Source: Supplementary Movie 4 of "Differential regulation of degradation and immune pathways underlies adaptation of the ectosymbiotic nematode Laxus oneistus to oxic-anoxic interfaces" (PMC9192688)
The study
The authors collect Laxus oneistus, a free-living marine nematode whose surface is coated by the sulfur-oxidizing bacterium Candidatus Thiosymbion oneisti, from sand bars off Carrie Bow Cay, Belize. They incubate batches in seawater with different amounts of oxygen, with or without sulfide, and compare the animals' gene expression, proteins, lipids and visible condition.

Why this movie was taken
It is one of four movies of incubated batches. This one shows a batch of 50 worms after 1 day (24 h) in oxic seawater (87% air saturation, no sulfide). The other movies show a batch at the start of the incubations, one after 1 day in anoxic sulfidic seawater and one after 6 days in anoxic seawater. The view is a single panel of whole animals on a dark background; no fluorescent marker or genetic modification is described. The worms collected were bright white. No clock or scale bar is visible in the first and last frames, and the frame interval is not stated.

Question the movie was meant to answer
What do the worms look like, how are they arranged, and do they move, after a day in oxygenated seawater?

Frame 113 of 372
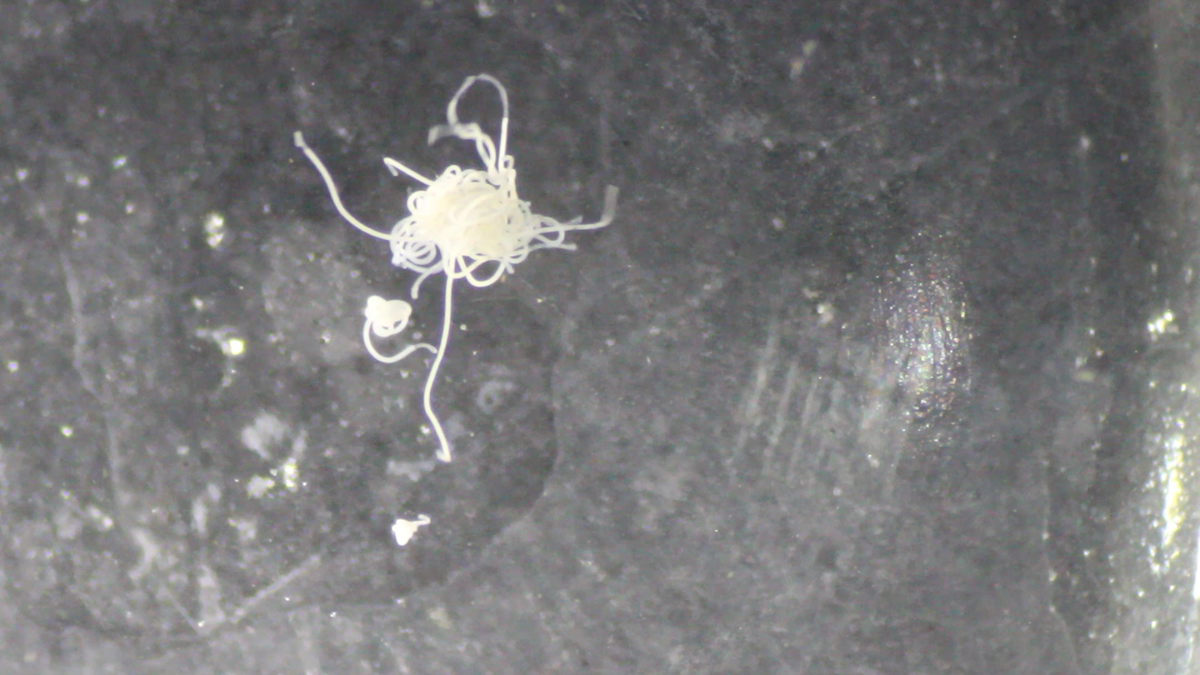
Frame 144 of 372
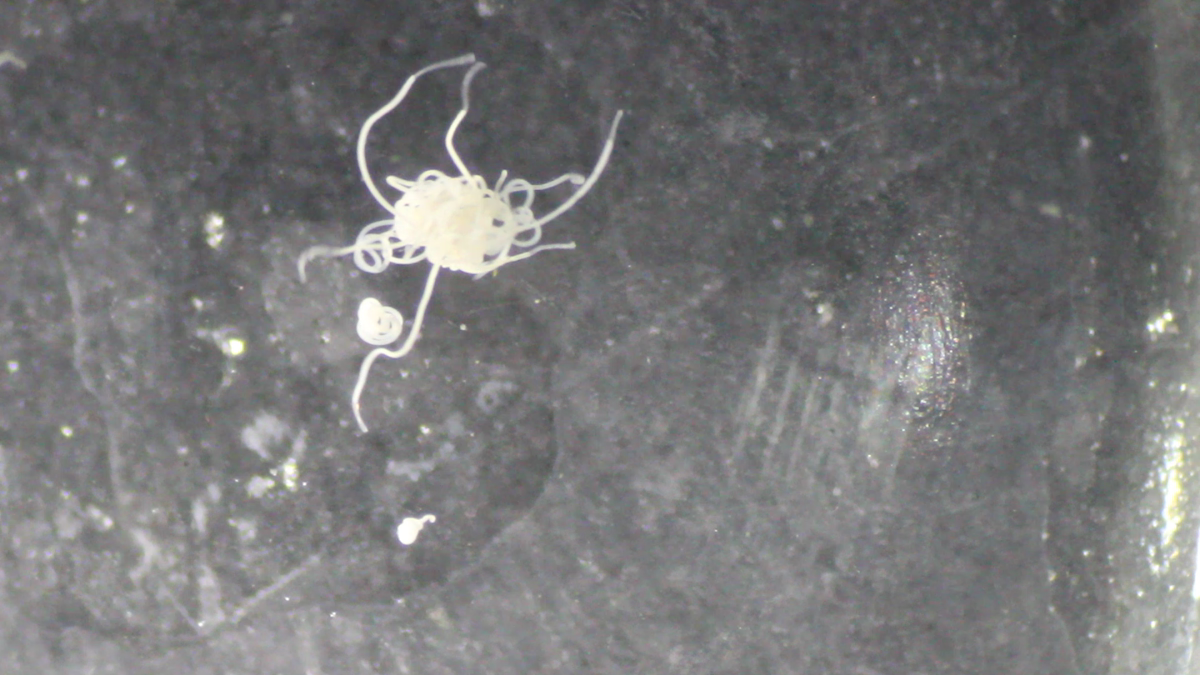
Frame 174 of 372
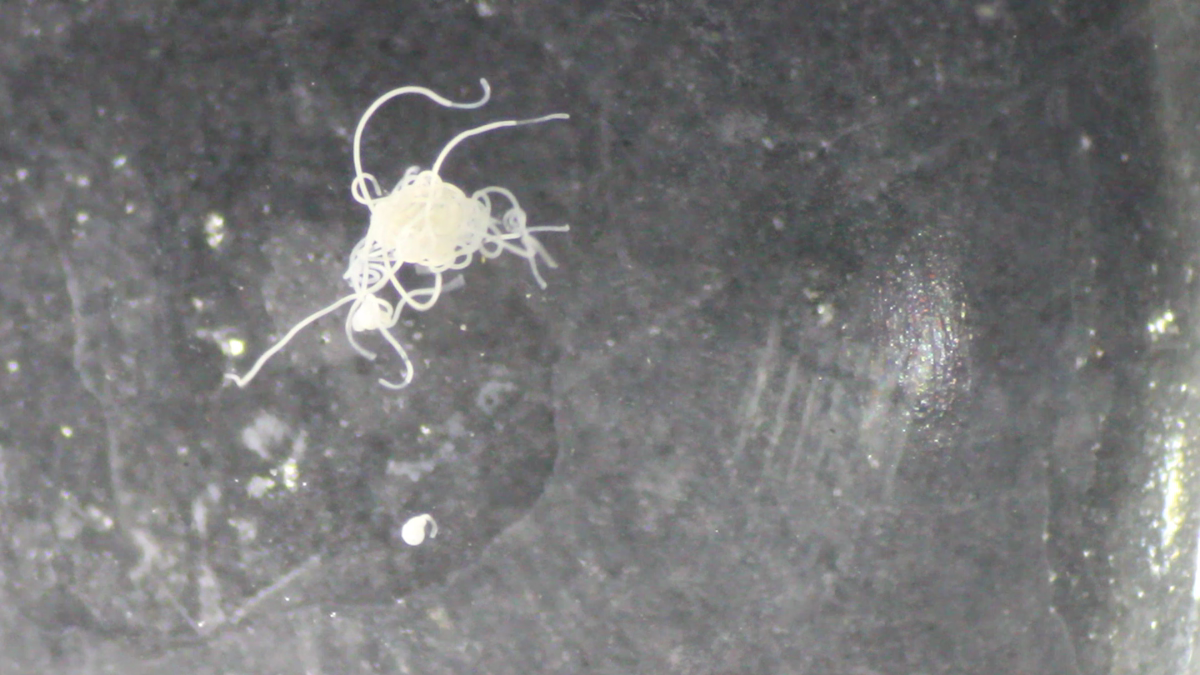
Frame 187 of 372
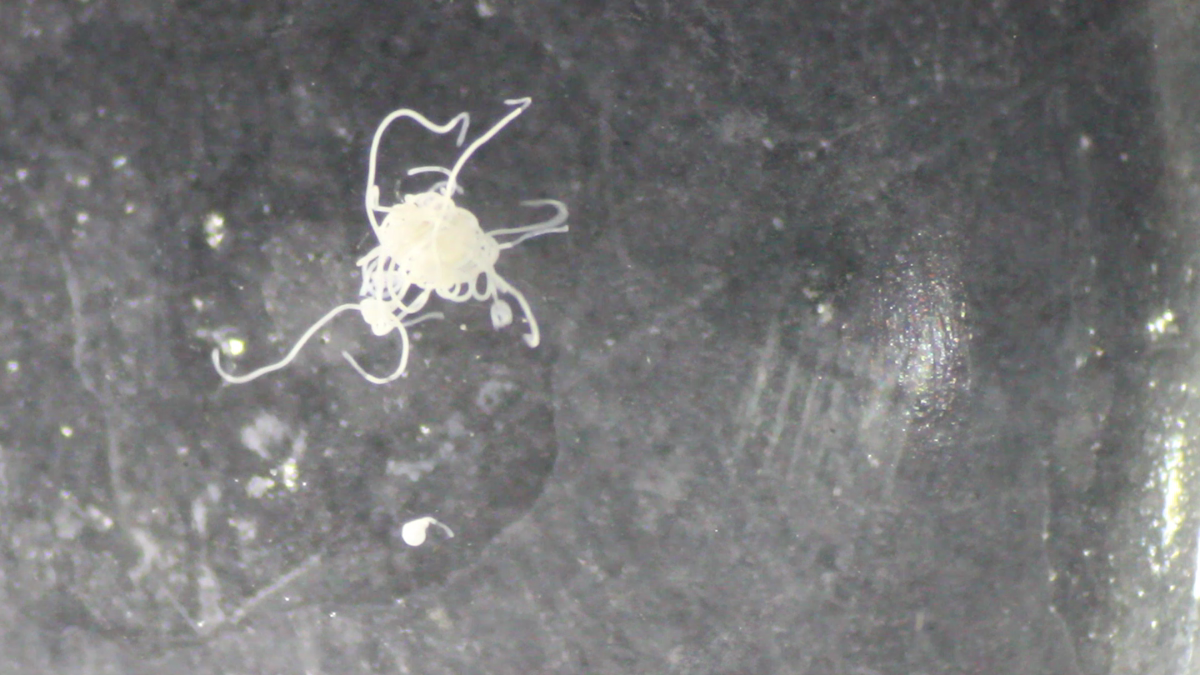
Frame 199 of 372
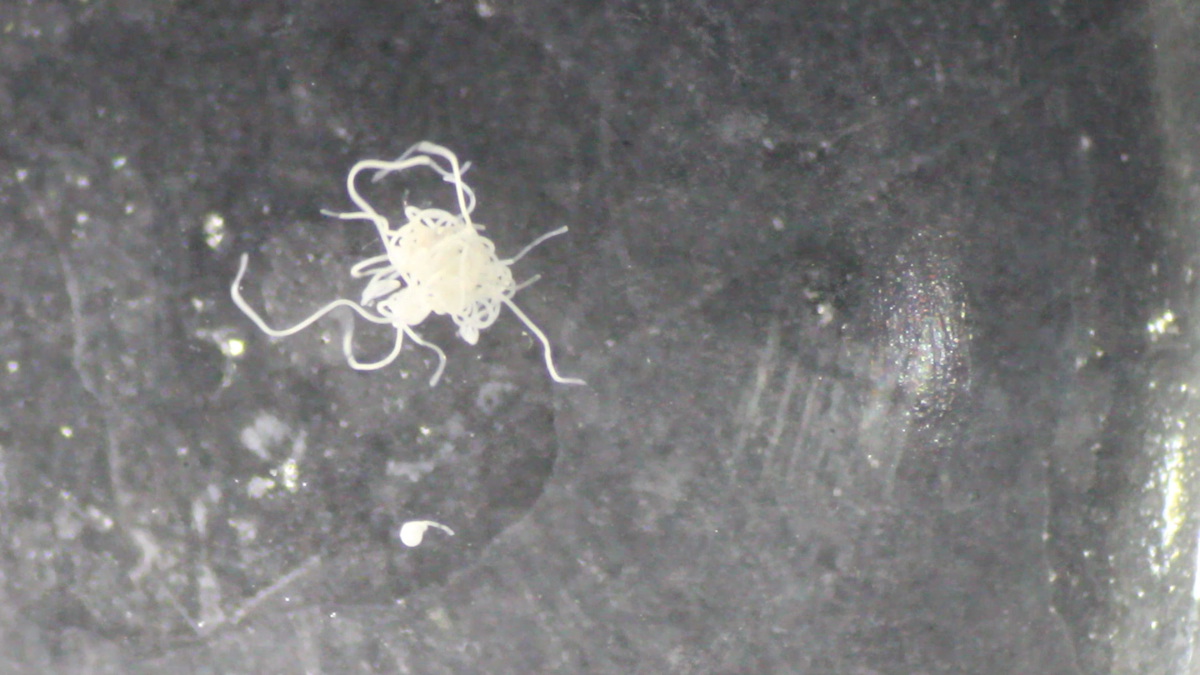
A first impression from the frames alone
The tangle takes up a detached, tightly coiled worm, with the core moving onto a nearly stationary animal. Seen: the detached worm's free end crosses a tangle worm (85-113). The detached worm winds into a compact spiral (128-149). Several tangle bodies pass around it (149-174), the gap closes, and by 199 no separate spiral can be followed. The core shifts toward the coil while the coil hardly moves until late. Established: this species seeks surface contact and curls around neighbours when out of sand. Inference: the group may enlarge by active members looping around a passive coil and hauling the core to it, without the recruit approaching. The movie has only one such event, and chance overlap or an attractive cue remains possible.

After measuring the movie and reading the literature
Worm tangle absorbs a coiled neighbour
In one film a ball of entangled marine worms takes in a coiled worm lying beside it; the ball did most of the final travelling, but the coiled worm also reached out and crossed a limb of the ball, so it was not a passive catch.

Limits first: this is one complete uptake in one film, seen from above. No control with dead worms or beads, no side view and no force measurement exists, so cause and mechanism are untested.

Laxus oneistus taken out of sand gathers into tight balls. Here a coiled worm beside such a ball is absorbed by it. The camera is steady to 1-2 pixels and nothing is spliced. The loose worm's free end first crosses a tangle arm at frames 92-112 and comes free again. It then winds up. At 146-148 an arm presses on its rim; a second and third follow. The gap closes by about 200. When the ball later moves off, the coil's old place is nearly empty (bright fraction 1.0 before, 0.04-0.10 at 242-252), so the worm left with the ball.

Who moves? From 139 to 185 the core covers about 42 pixels of the gap and the coil about 8. That supports the first reader for this stretch only. Earlier, from 31 to 97, the coil itself closed about 38 pixels and the core none.

Nor is the recruit passive. At 149-162 a free end grows from the coil's rim and crosses a tangle arm. Hauling is not shown: the core closed 20 pixels before rim contact, its later approach is within the range of its own wandering (null fraction 0.08-0.09), and it was not aimed specifically at the coil.

Contact is not enough. Of roughly eight overlaps counted by eye in three films, one ended in complete uptake. At time zero, a coil and a tangle touch and part several times before a last, unfinished approach. In six-day anoxia a knot and a cluster bridge and part. A second knot in the main film, apparently never touched, stays free; one distant case proves little.

The source paper says of these films only that the worms keep moving, look normal and did not form tight clusters in anoxia. Its incubation figure shows vials, not behaviour. Curling around conspecifics is published for this species; blob growth by entanglement, and entwining and dragging, are published for annelids. What remains new is a filmed joining step in this nematode, with both partners engaging. I rate it a new case of a known kind, of modest interest.

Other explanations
1. Hauling by anchored arms (about 25%, compatible with the above). For: with arms overlying the coil, the core comes 25 px nearer at 163-185 and the coil about 6 px. Against: 20 px of core approach precede rim contact (135-146), and post-contact approach is within the range of the core's own motion (null fraction 0.08-0.09).
2. Chance drift of the core over the coil, then passive snagging (about 25%). For: core displacement is not exceptional and not specific to the coil's direction. Against: the recruit's free end visibly engages an arm; the coil leaves with the core.
3. A cue acting at a distance (about 5%). No directional specificity; not properly testable with one target.
4. Artefact: drift and splice excluded. Coil intact but hidden inside the ball cannot be excluded, but is still incorporation.

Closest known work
Nearest: PMC3294214 (passages opened): L. oneistus out of sediment curls around itself or conspecifics by thigmotaxis, anterior end protruding; Fig. 1a legend describes an aggregation of about 50. Same species, same tangle. Left as new: a filmed joining step.
PMC10523214 (passages opened): annelid worm blobs grow by coalescence through entanglement, random-walk, and are moved by outer worms. Same general mechanism; different phylum.
PMC10495593 (passages opened): tubificine worms extend from a blob, entwine pegs and drag the blob. Close to the hauling reading; annelids, inert pegs, hours.
PMC3000325 (search result only): root-knot nematode juveniles clump. PMC8017985 (blackworm blobs): could not be opened.

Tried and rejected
Came out against the reading: 'coil hardly moves' (coil closed about 38 px at 31-97); 'core is hauled' (20 px before rim contact); 'core heads for the coil' (dummy targets); 'contact leads to uptake' (about 1 of 8 overlaps).
Technical: threshold core track jumps at frame 172 when masks fuse; a larger-disk rerun returned nothing; replaced by a distance-transform core and template-tracked coil. Coil tracking after 190 not trusted. First coil track in Movie 2 failed, replaced, its frame 236 ignored. Number of worms in the coil not resolved.

